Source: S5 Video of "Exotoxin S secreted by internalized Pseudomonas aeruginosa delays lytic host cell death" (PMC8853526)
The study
The authors use time-lapse imaging of human epithelial cells infected with the bacterium Pseudomonas aeruginosa to study how its type III secretion system (T3SS) and secreted effectors relate to life inside host cells and to host cell death.

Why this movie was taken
To switch on the T3SS only after invasion. Human corneal epithelial cells were infected for 3 h with wild-type PAO1, PAO1ΔexsA (T3SS-negative control) or PAO1ΔexsA Prha-exsA (rhamnose-inducible ExsA). Amikacin, which does not enter intact cells, was added at 3 h to kill extracellular bacteria; 0.2% rhamnose was added at 3.5 h where marked +rha. Green: T3SS-GFP reporter in bacteria, reporting T3SS expression rather than all bacteria. Blue: nuclei (Hoechst). Red: propidium iodide, marking permeabilized (dead) cells; magenta is red over blue. Nine labelled panels: top row, the three strains without rhamnose; middle row, three PAO1 +rha fields; bottom row, three PAO1ΔexsA Prha-exsA +rha fields. Imaged hourly, 4 to 20 h post-infection; no clock or scale bar; the file repeats frames.

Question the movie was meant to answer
When T3SS expression is induced only after invasion, what do the bacteria and host cells do over time, compared with wild type and uninduced controls?

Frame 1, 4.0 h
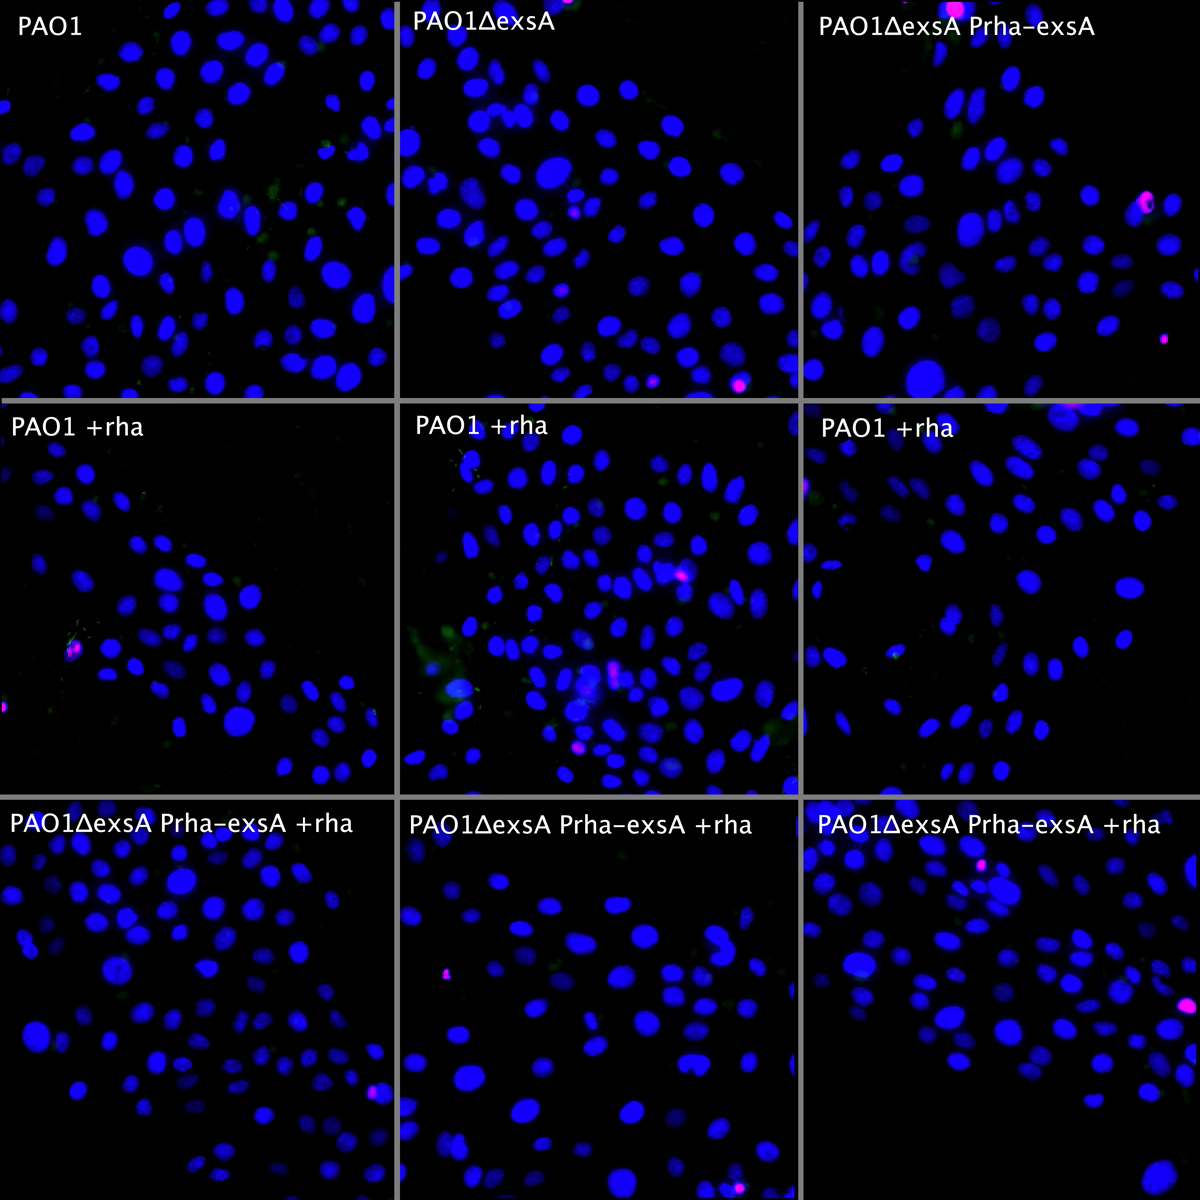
Human corneal epithelial cells are hosting *P. aeruginosa* that entered over three hours, and almost all still have intact membranes: their nuclei take Hoechst but exclude propidium iodide. The bacterium's T3SS is a needle that injects effectors into the host; in PAO1 these are known to be ExoS, ExoT and ExoY. ExsA is the transcriptional activator of the whole regulon, so ΔexsA bacteria can invade without building the needle, and rhamnose-driven ExsA lets the authors switch it on after entry. Earlier work places T3SS-negative bacteria in vacuoles, whereas ExoS helps wild type reach the cytosol and delays host death. The test is whether late induction restores that intracellular life.

Only some PAO1 fields show clear T3SS-GFP, as sparse specks and short rods, including a cluster around a propidium iodide-positive nucleus in one +rha field. Broader haze at the edge of another island may be host autofluorescence. The inducible strain shows essentially no reporter, as expected just 0.5 h after rhamnose, since ExsA, then GFP, must be made and mature. That does not mean bacteria are absent, because T3SS-off bacteria are invisible here. The few dead cells occur even with ΔexsA, so they set a T3SS-independent baseline.

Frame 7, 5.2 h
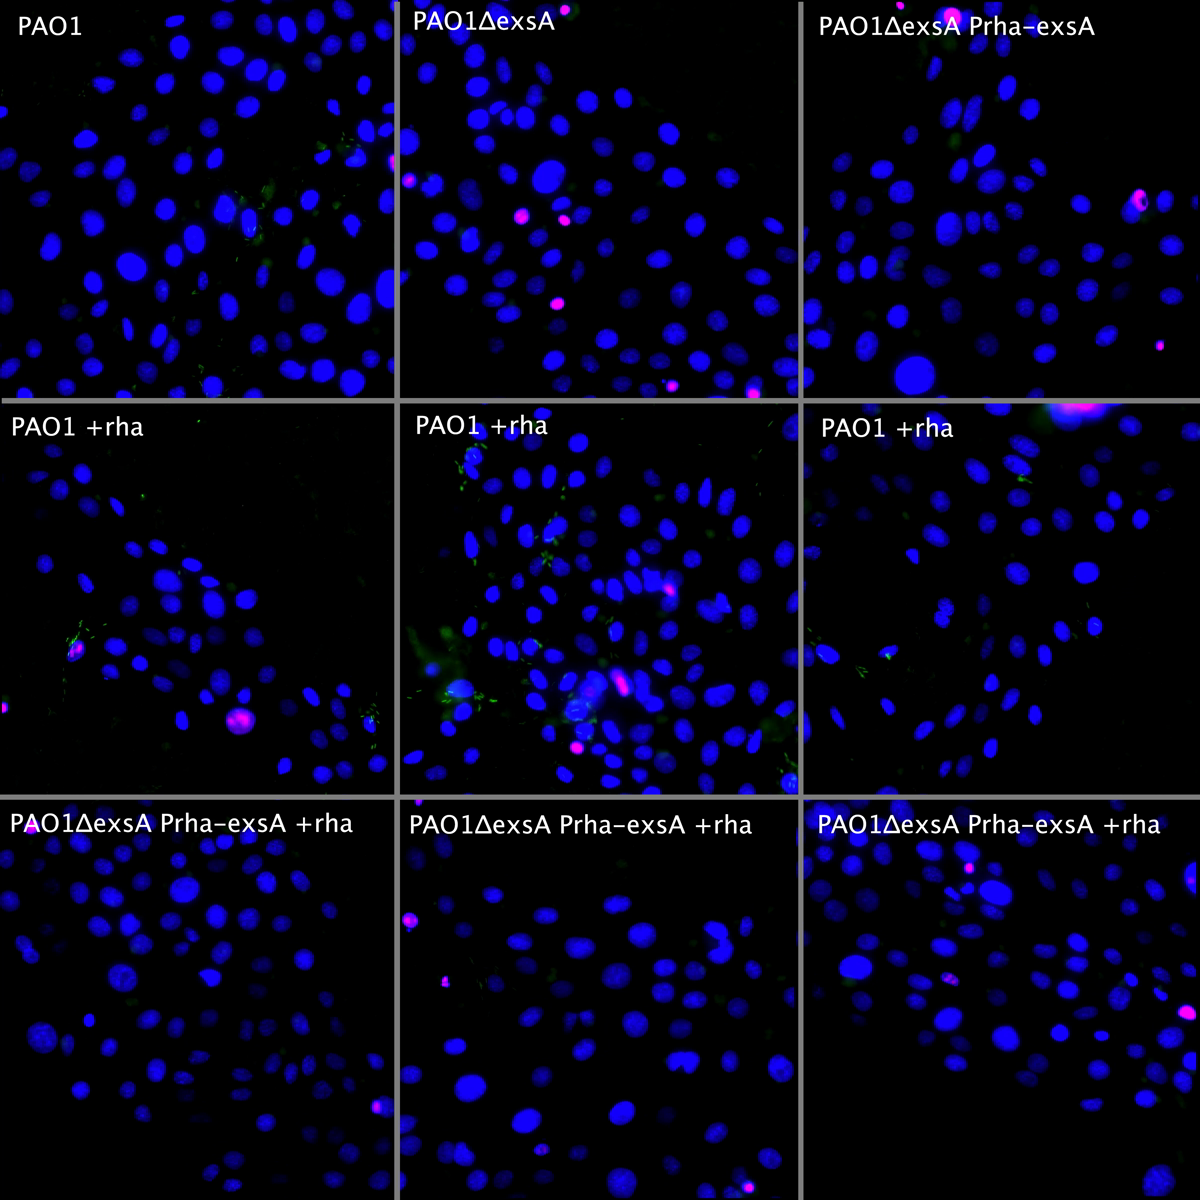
Wild-type bacteria that survived amikacin are now running their T3SS more strongly inside host cells. In PAO1 with or without rhamnose, more T3SS-GFP rods appear, clustered beside nuclei and strung between them in the +rha fields. Amikacin should have killed extracellular bacteria, so this rise points to live intracellular ones. Either more bacteria are switching on or those already on are dividing; the reporter cannot separate these. Most cells beside these rods still exclude propidium iodide, although one large nucleus in a +rha field has become permeabilized.

The inducible strain remains dark with rhamnose. Probably the sugar must still cross host membranes, or ExsA and GFP are still accumulating.

In ΔexsA-infected cells, several faintly stained nuclei become small and brightly propidium iodide-positive, so these cells complete membrane failure without a T3SS. In other work, ΔexsA bacteria inside corneal epithelial cells kill them at a rate similar to wild type, partly through host caspase-4 [PMC10597407], so T3SS-off bacteria may be driving this death too. With one field and no uninfected control here, that is probable rather than shown.

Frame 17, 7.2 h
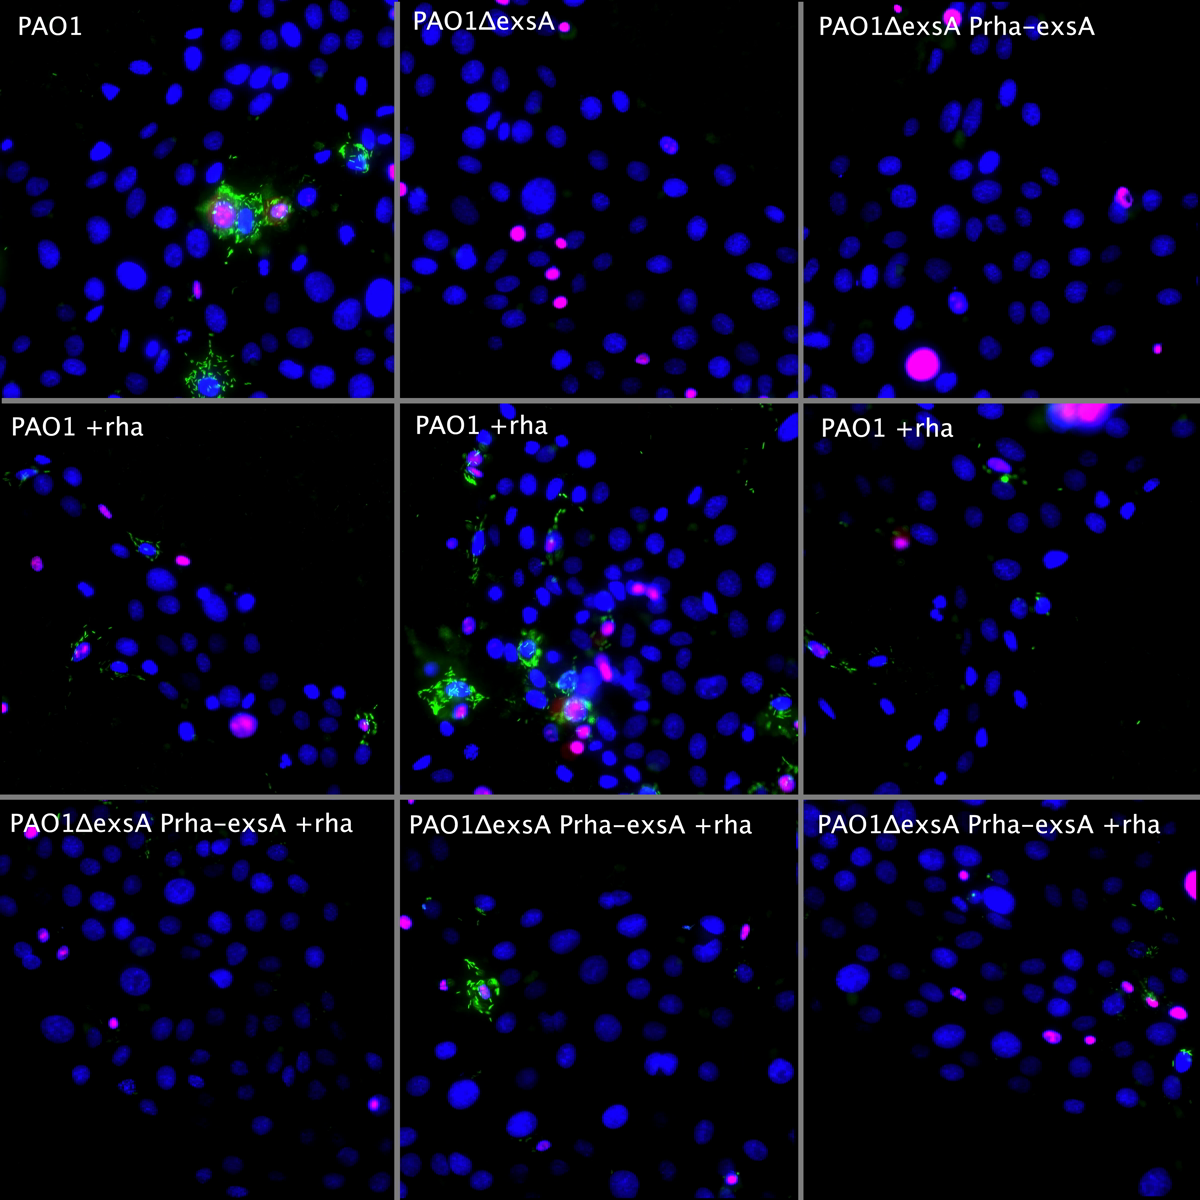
Rhamnose is now switching on the T3SS in bacteria already inside cells, and the first heavily occupied induced host fails almost at once. In the middle inducible field, T3SS-GFP rods surround one nucleus that excludes propidium iodide at 6 h; by 7 h the rods are several times brighter and the nucleus admits the dye. In the right field, rods appear beside a nucleus that itself became permeable between 5 and 6 h. Late induction therefore does not guarantee a long-lived host. Elsewhere there are only scattered rods, and the uninduced strain shows none, so the earlier darkness probably was an induction lag. The rods spread singly around the nucleus, suggesting a move into the cytosol, although no vacuole marker confirms it.

Wild-type bacteria fill individual cells in the same pattern, while most neighbours stay reporter-negative. Replication within a few hosts probably contributes, alongside stronger reporter expression. In the PAO1 field, nuclei ringed by rods exclude dye at 6 h but two admit it by 7 h, so bacterial expansion precedes membrane failure there.

Death without visible T3SS continues: a large nucleus in the uninduced field becomes permeabilized by 6 h, and small dead nuclei accumulate in induced fields.

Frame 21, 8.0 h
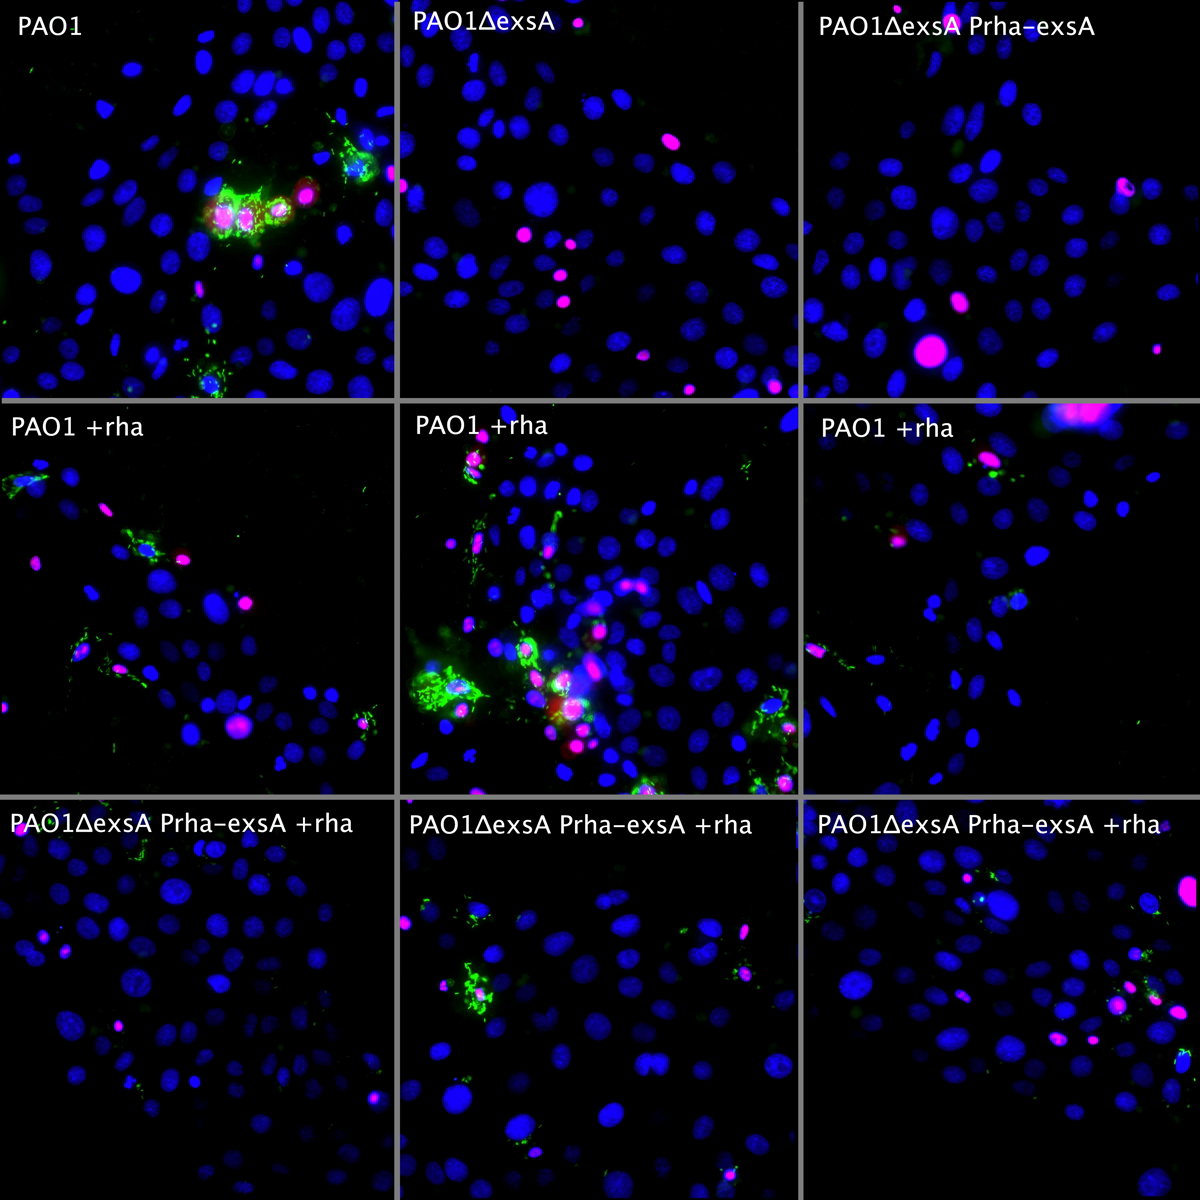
Wild-type bacteria are now outlasting the membranes of many hosts they fill. In the PAO1 cluster, the middle nucleus, which excluded propidium iodide at 7 h, now admits it, and in the middle PAO1 +rha field several rod-ringed nuclei do the same; dead nuclei there nearly double within the hour. Another packed PAO1 cell still excludes the dye as its rods grow denser, so a heavy T3SS-on load does not kill at once. Growth is not universal either: a living PAO1 host ringed by separate rods at 7 h loses about a third of its reporter by 8 h, perhaps because bacteria leave it, switch off or move out of focus. Rods persist around dead nuclei, but this does not prove survival: amikacin can now enter, and GFP may outlast the bacterium.

Induction is spreading to more hosts. In the middle inducible field, small rod groups now sit beside several more nuclei, probably late responders or early replication. Induced hosts also keep failing: two nuclei with rods beside them in the right field now admit dye.

One nucleus in each uninduced T3SS-off field goes from faint to intense propidium iodide with no rods nearby. A rod-free neighbour of the PAO1 cluster also dies, so T3SS-off bacteria may kill there too, or damage may spread.

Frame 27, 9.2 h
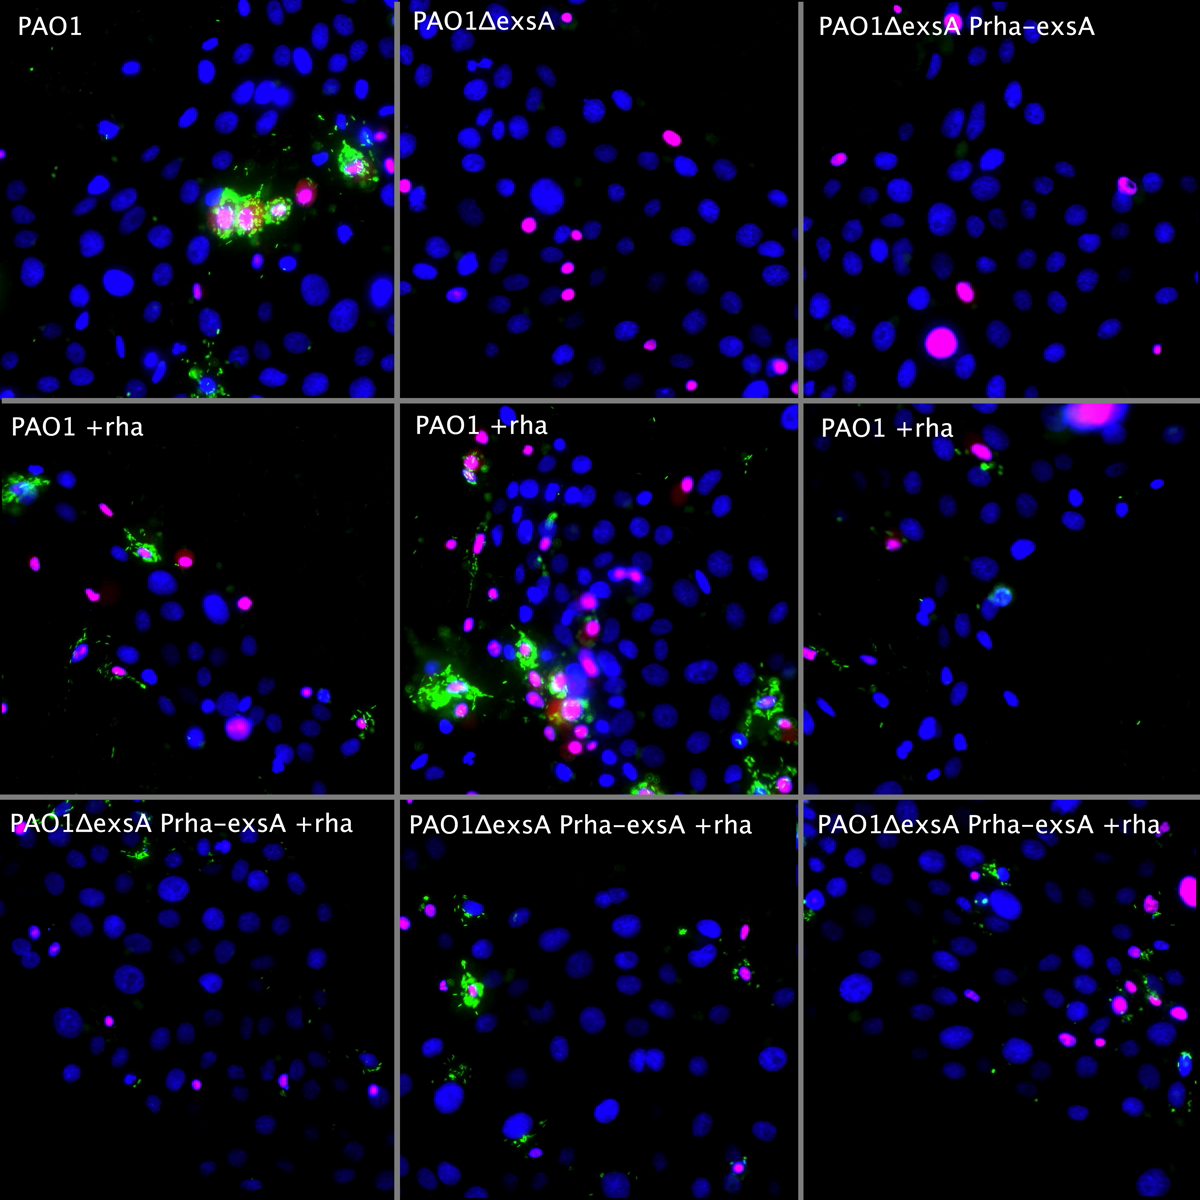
Rhamnose-induced bacteria continue to expand the T3SS-on population, but it remains patchy. In the middle inducible field, rods thicken beside a lower nucleus and appear beside another that had almost none at 8 h; small groups also grow in the other two fields. Staggered responses to rhamnose and replication could each contribute. Induced hosts go on failing: in the right field, another nucleus with rods beside it goes from excluding propidium iodide to admitting it, and one in the left field does the same.

Wild-type hosts take the same step, with rod-packed nuclei in PAO1 and the left PAO1 +rha field becoming permeabilized. The denser, rounder cell in that +rha field shows only a trace of dye, so tolerance varies between hosts. The first induced host to fail draws its rods into a tighter mass around its dye-filled nucleus, probably because the dead cell is shrinking.

T3SS-independent death is slow here: the uninduced inducible field gains one clear dead nucleus, while ΔexsA barely changes. Reporter-free cells also die in PAO1 +rha, so T3SS-on bacteria cannot be credited with every death.

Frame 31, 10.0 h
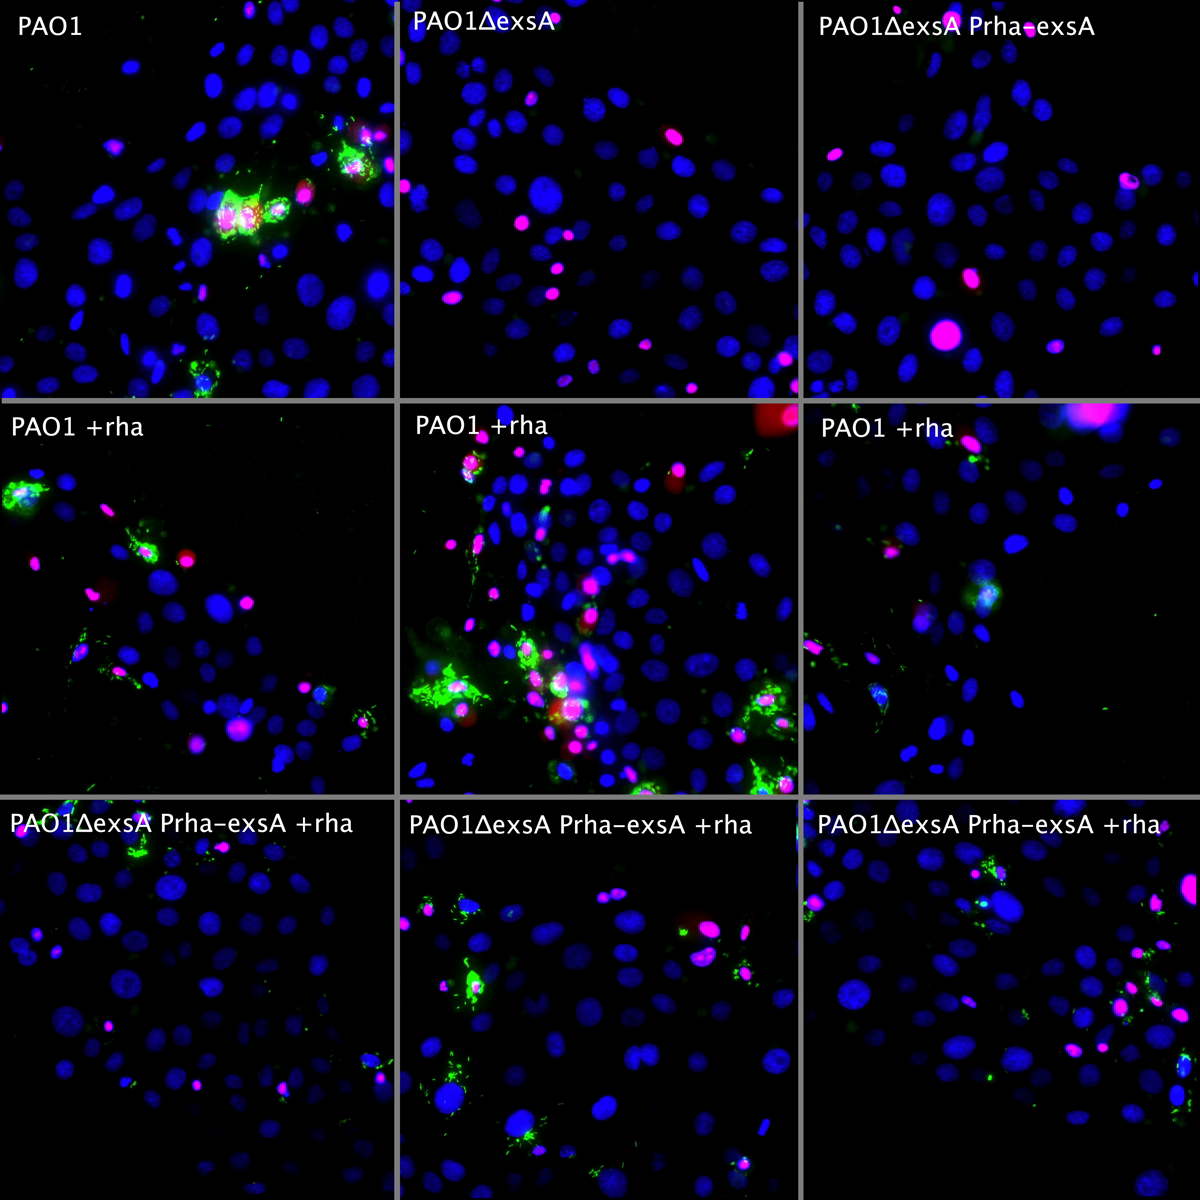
Rhamnose-induced bacteria are still gaining ground inside hosts. In the middle inducible field, T3SS-GFP rods thicken beside a large nucleus that excludes propidium iodide, and another small group grows near the bottom. The heavily loaded dead host pulls in further, supporting shrinkage.

Wild-type bacteria also light up late: rods now surround an intact nucleus in the left and the right PAO1 +rha fields, where few or none showed at 9 h. Delayed T3SS activation or growth from a few bacteria probably explains this better than new invasion, given the amikacin. The packed host in the left field, which showed only a trace of dye an hour ago, now has a strongly dye-positive nucleus, so its tolerance ended soon after rods filled it. A second packed host in the right field is beginning to admit dye.

Death without reporter continues. Several ΔexsA nuclei and at least one in the uninduced inducible field newly admit propidium iodide. In the middle induced field, two adjacent nuclei die, one beside a compact reporter-positive spot; two others die away from visible rods. Induction therefore still does not protect every host, perhaps because some bacteria remain T3SS-off.

